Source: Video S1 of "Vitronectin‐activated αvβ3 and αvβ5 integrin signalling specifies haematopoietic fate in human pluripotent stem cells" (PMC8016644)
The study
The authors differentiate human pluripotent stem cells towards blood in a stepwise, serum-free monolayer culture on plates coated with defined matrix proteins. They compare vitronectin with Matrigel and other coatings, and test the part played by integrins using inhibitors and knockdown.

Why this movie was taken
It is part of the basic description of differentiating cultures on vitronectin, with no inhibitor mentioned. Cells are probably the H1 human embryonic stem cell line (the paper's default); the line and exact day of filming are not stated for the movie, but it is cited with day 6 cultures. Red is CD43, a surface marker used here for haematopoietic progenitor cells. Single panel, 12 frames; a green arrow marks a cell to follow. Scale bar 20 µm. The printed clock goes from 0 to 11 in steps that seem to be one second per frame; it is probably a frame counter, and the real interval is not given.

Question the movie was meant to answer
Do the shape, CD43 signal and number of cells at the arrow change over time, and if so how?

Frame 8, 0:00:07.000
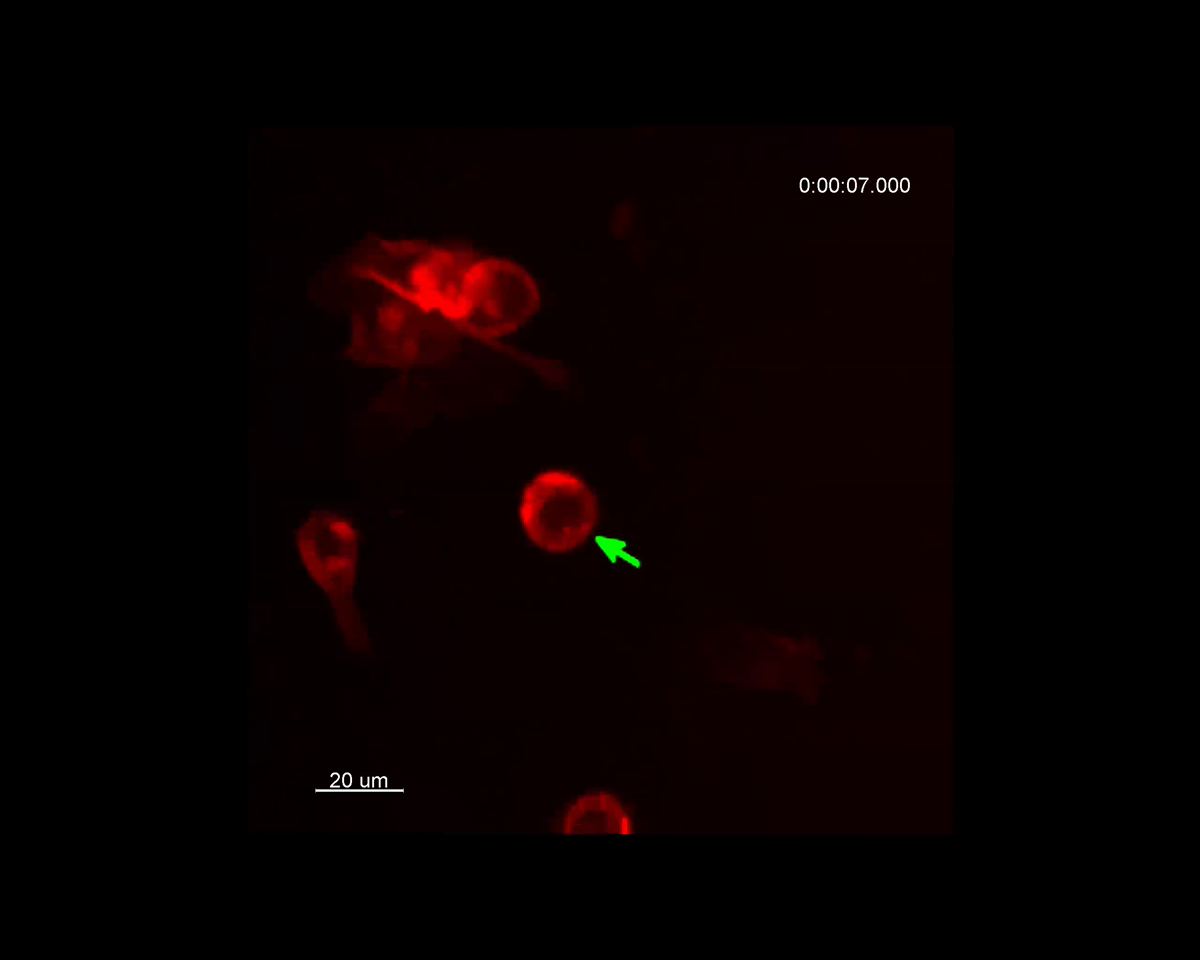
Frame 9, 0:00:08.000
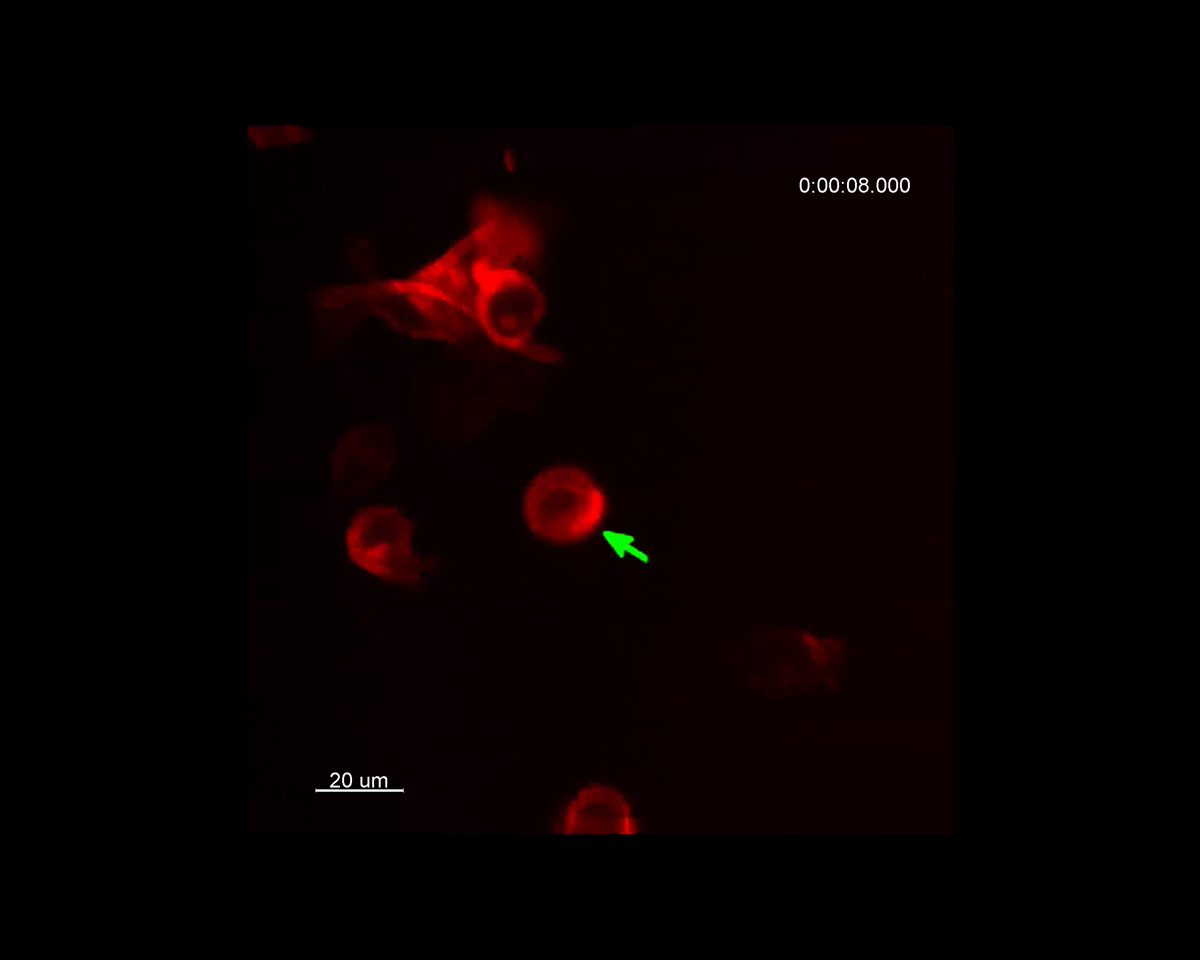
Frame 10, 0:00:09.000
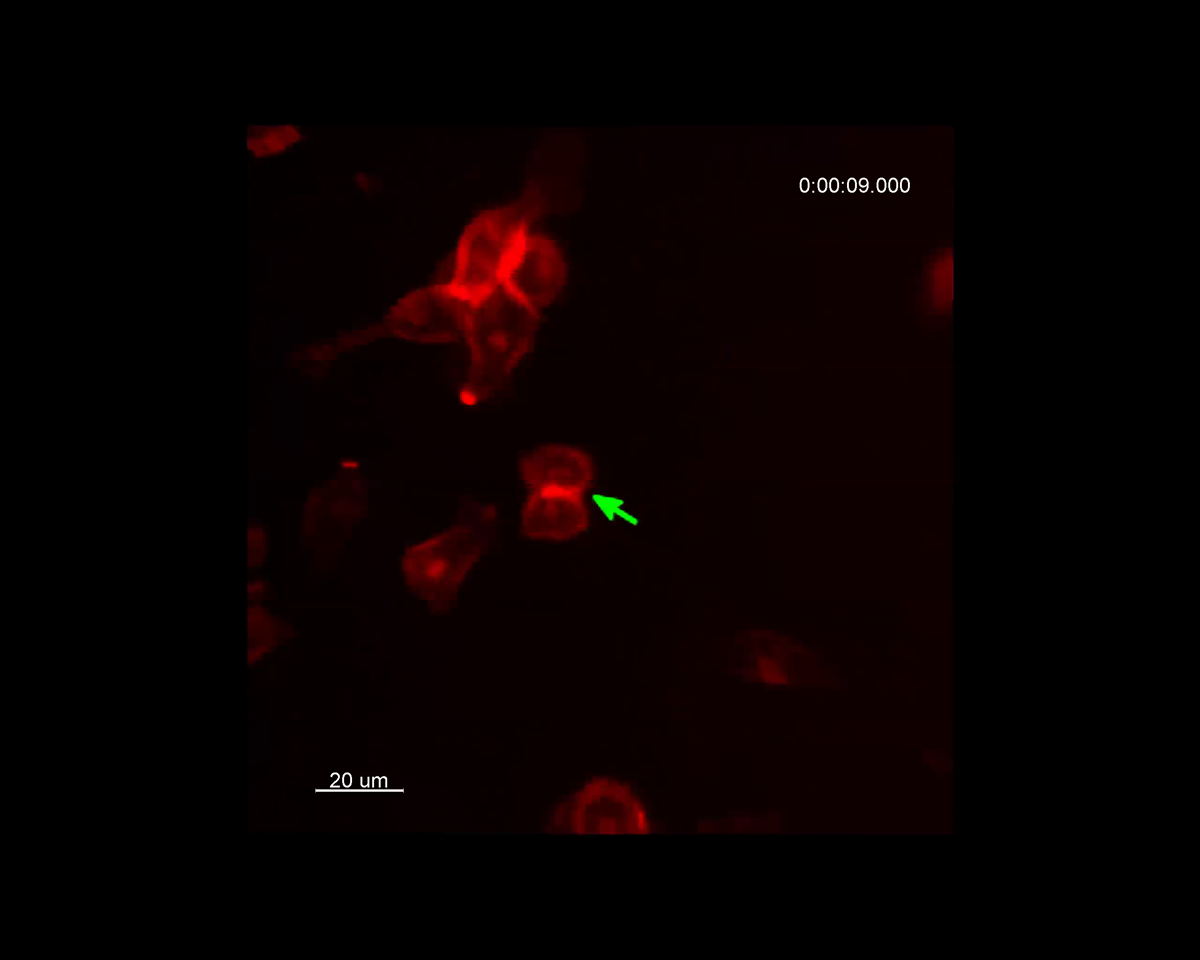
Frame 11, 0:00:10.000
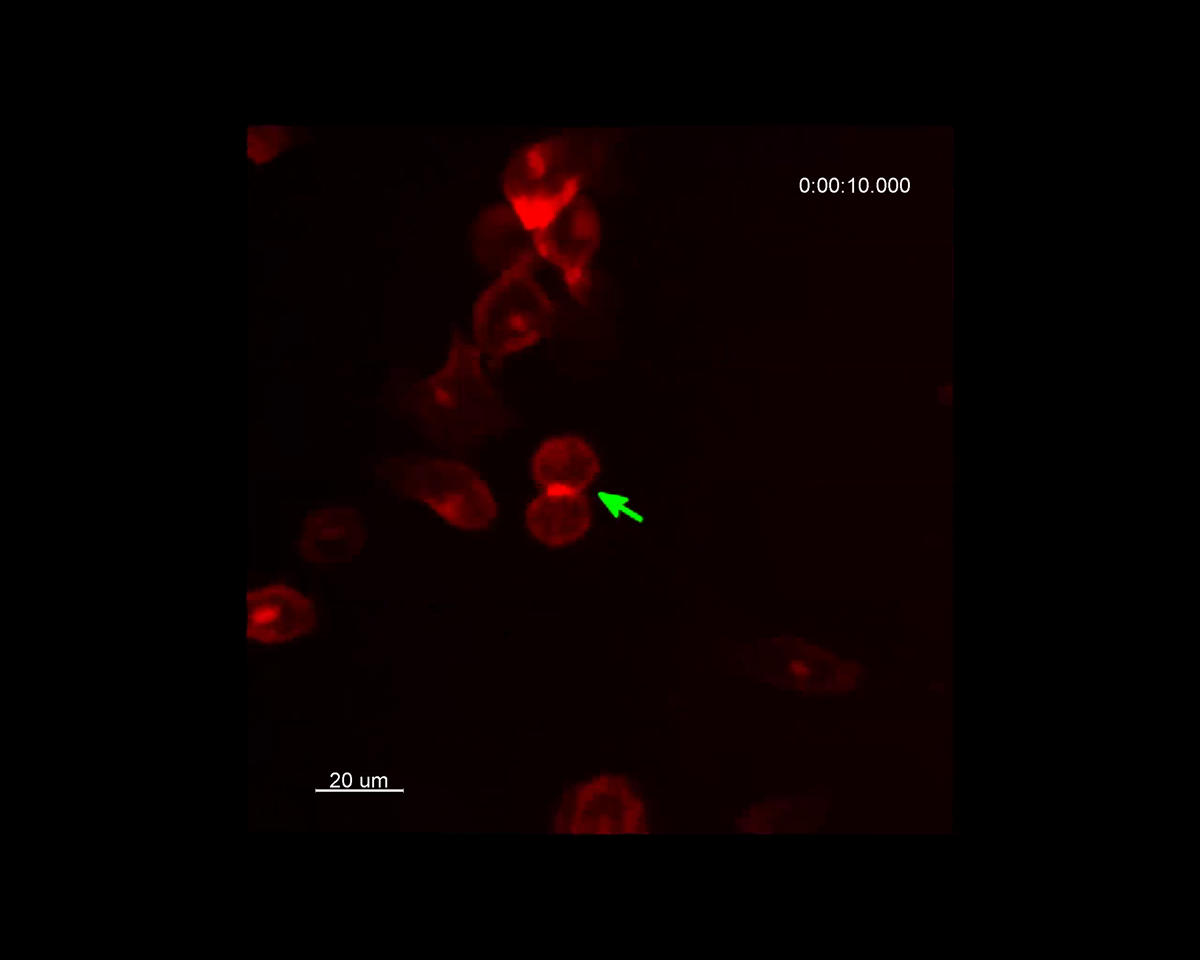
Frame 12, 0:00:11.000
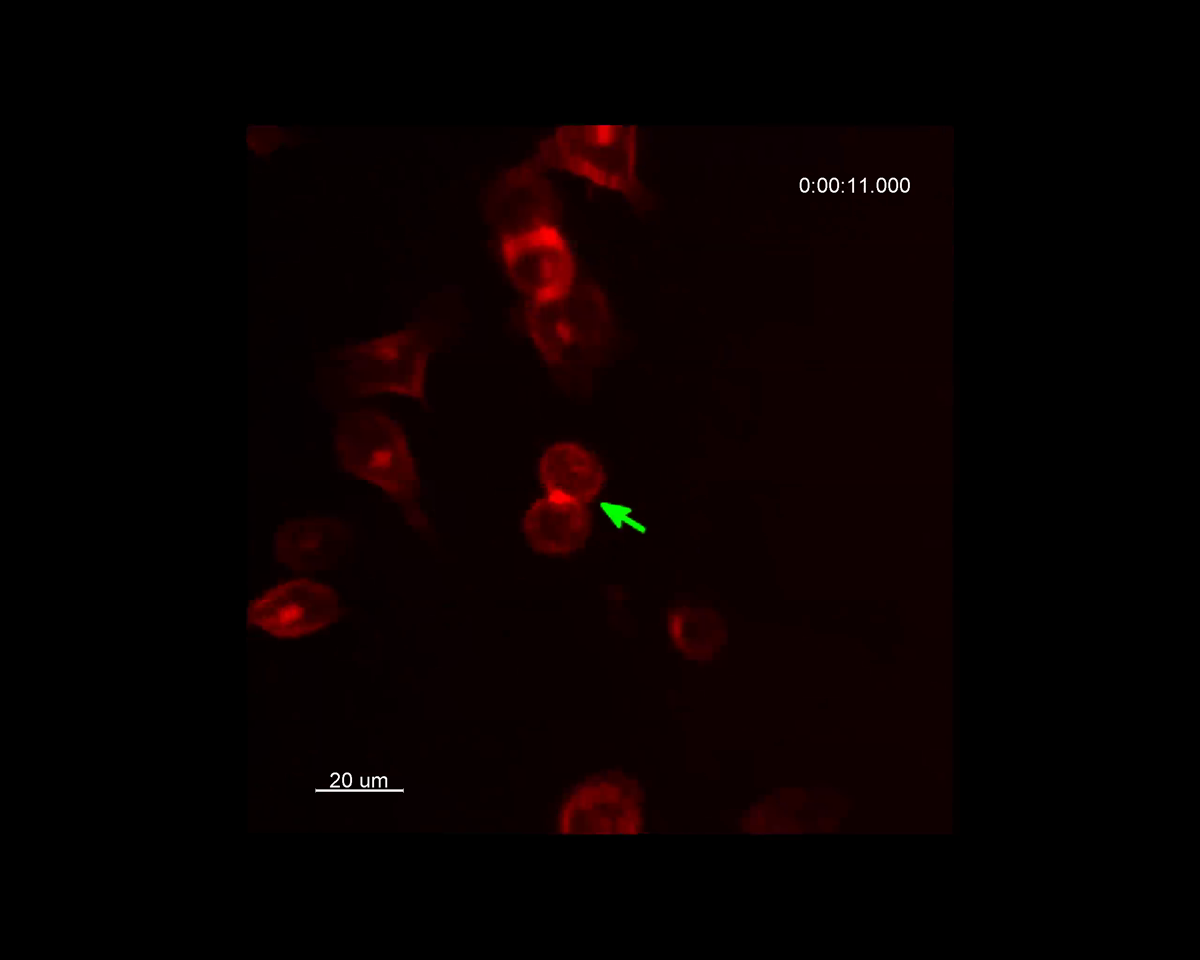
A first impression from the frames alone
CD43 stays concentrated at the division plane and follows the shrinking contact. Seen: when the sphere becomes two halves, CD43 is brightest at their shared border. My notes put it at least 2.5 times the outer rims, against about 1.3-1.5 times for two abutting non-dividing neighbours in frame 7. The patch remains compact and off-centre as the contact shrinks in frames 11-12. Known: CD43 binds ERM proteins, and ERM proteins can act at the cortex of dividing cells. Inference: CD43 may be retained at the furrow or bridge, or delivered there by trafficking. A bulky, negatively charged mucin would be expected to resist close membrane apposition, so its persistence here is unexpected. Plain membrane stacking or membrane viewed edge-on is still possible.

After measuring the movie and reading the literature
Blood-cell marker CD43 gathers where a cell divides
In the one dividing cell filmed, the surface protein CD43 is brightest between the two daughters, but the cell already carried a bright patch before it divided, some non-sister cells also meet at bright contacts, and CD43 gathering at the division furrow was probably described in the 1990s.

The tests that would settle this cannot be run here: there is no neutral membrane marker, no third dimension, no known frame interval, and only one clear division. What follows describes that one cell.

The arrowed spindle-shaped cell rounds up in frame 8 and is two joined daughters by frame 10. The first reader saw CD43 brightest at their border and inferred retention or delivery at the furrow. The border is bright in 3 of 3 frames: its maximum is 2.6-2.9 times the outer rims, against 1.48 for the frame-7 neighbours. The peaks are clipped at the display ceiling. The patch shortens from 8.7 to 5.4 um, more than the neck does (12.4 to 10.3 um), and leans slightly to the left in frames 11-12.

Several measurements weaken a special role for division. The undivided sphere already has a bright cap. The share of signal in bright pixels falls from frame 8 to frame 11 and then is flat, with no rise in the total, so delivery of new CD43 is unsupported. Four of five non-sister contacts are 1.6-1.9 times rim, with three saturated. Of 21 other cell-frames, six have strong bright spots and three equal the dividing pair. In favour of a real change, the sphere's own contrast was only 2.1-2.3 before division and 2.9-3.0 after.

Plain stacking of two membranes predicts 156-177 from the median rim, well below the observed 252-255, but 196-235 from the brighter rim. Geometry is therefore weakened, not excluded.

My preferred explanation, at about 50%, is that existing CD43 is gathered or kept at the furrow through the actin cortex. The continuity of cap and patch and the mechanism are inferred: the cap moves between frames 8 and 9 and cannot be tracked. Membrane geometry takes about 33% and antibody-driven capping about 12%; the Methods do not describe the live stain.

The source paper uses the movie to show rounding, CD43 gain and two daughters, and says nothing of CD43 placement. Figures 1, 2 and 5 hold no CD43 image. The nearest paper I opened shows ezrin, an ERM protein, at the furrow. From memory, Yonemura and colleagues in 1993 reported CD43 itself concentrated in the cleavage furrow; I could not open it. On that untested lead I judge the finding real but very probably already known, with at most a new cell type to add.

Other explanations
1. Membrane geometry (two apposed membranes, edge-on or tilted furrow wall, folded membrane). About 33% as main cause. For: the bright-rim two-membrane prediction (196-235) comes near the clipped peak; 4 of 5 non-sister contacts are 1.6-1.9 times rim. Against: the median-rim prediction is 156-177; the frame-7 pair has median 0.91; the profile is one-sided in frames 11-12. Folding or tilt is not excluded.
2. Antibody-driven patching/capping, then movement to the furrow. About 12% as main cause. For: 6 of 21 other cell-frames carry strong bright spots; live staining presumably used an antibody. Against: leukocytes polarise CD43 to the uropod. Untested: the Methods do not describe the live stain.
3. Delivery of new CD43 to the bridge. About 4%. Against: no increase in total or bright signal, though clipping limits this.
4. Noise, duplicated frames or compression: <1%.

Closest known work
Nearest opened: PMC6933522, CLIC4 and ezrin at the cleavage furrow and midbody. Same: place and ERM linker. Different: not CD43, not blood progenitors. Against this paper alone, what is left is CD43 itself at the furrow of one hPSC-derived progenitor, live.
Probable direct precedent, NOT opened: Yonemura, Nagafuchi, Sato and Tsukita, J Cell Biol 1993, CD43 (leukosialin) concentrated in the cleavage furrow through its cytoplasmic domain and actin. Recalled from memory; a search with its title did not return it and guessed ids were not in the open collection. It is a lead, not a test. If right, what remains is only a new cell type and a time-lapse with a prior cap.
PMC3826749 (opened; abstract): PKC-theta controls CD43 and ERM at the T-cell uropod; polarised CD43, no division.
PMC8541244 (opened): CD43 as a uropod-directed protein, antibody copatching; no furrow passage found.
PMC3619129, PMC11970457: opened, no furrow match. PMC3909886: opened, review of asymmetric division in blood cells; no CD43 furrow passage among those returned.

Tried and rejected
Frame-7 pair as control: ratio reproduced (1.48), but it is the dimmest of 5 non-sister contacts. New CD43 delivered: not supported, bright share and total do not rise under three thresholds. Uniform two-membrane sheet: exceeded with the median rim, nearly matched with the bright rim in frames 11-12, so weakened but not excluded. Duplicate frames: none. Corrections to my first report: 'falls steadily' now reads falls to frame 11, then flat; 'near rim level' on the right side is 101-145 against rims of 74-108; the single-cell range no longer counts the frame-4 cluster object as a lone cell. Segmentation merged a neighbour in frame 4 and the neck search missed the neck in frame 11; neither value is used. One script failed, rerun in a check.

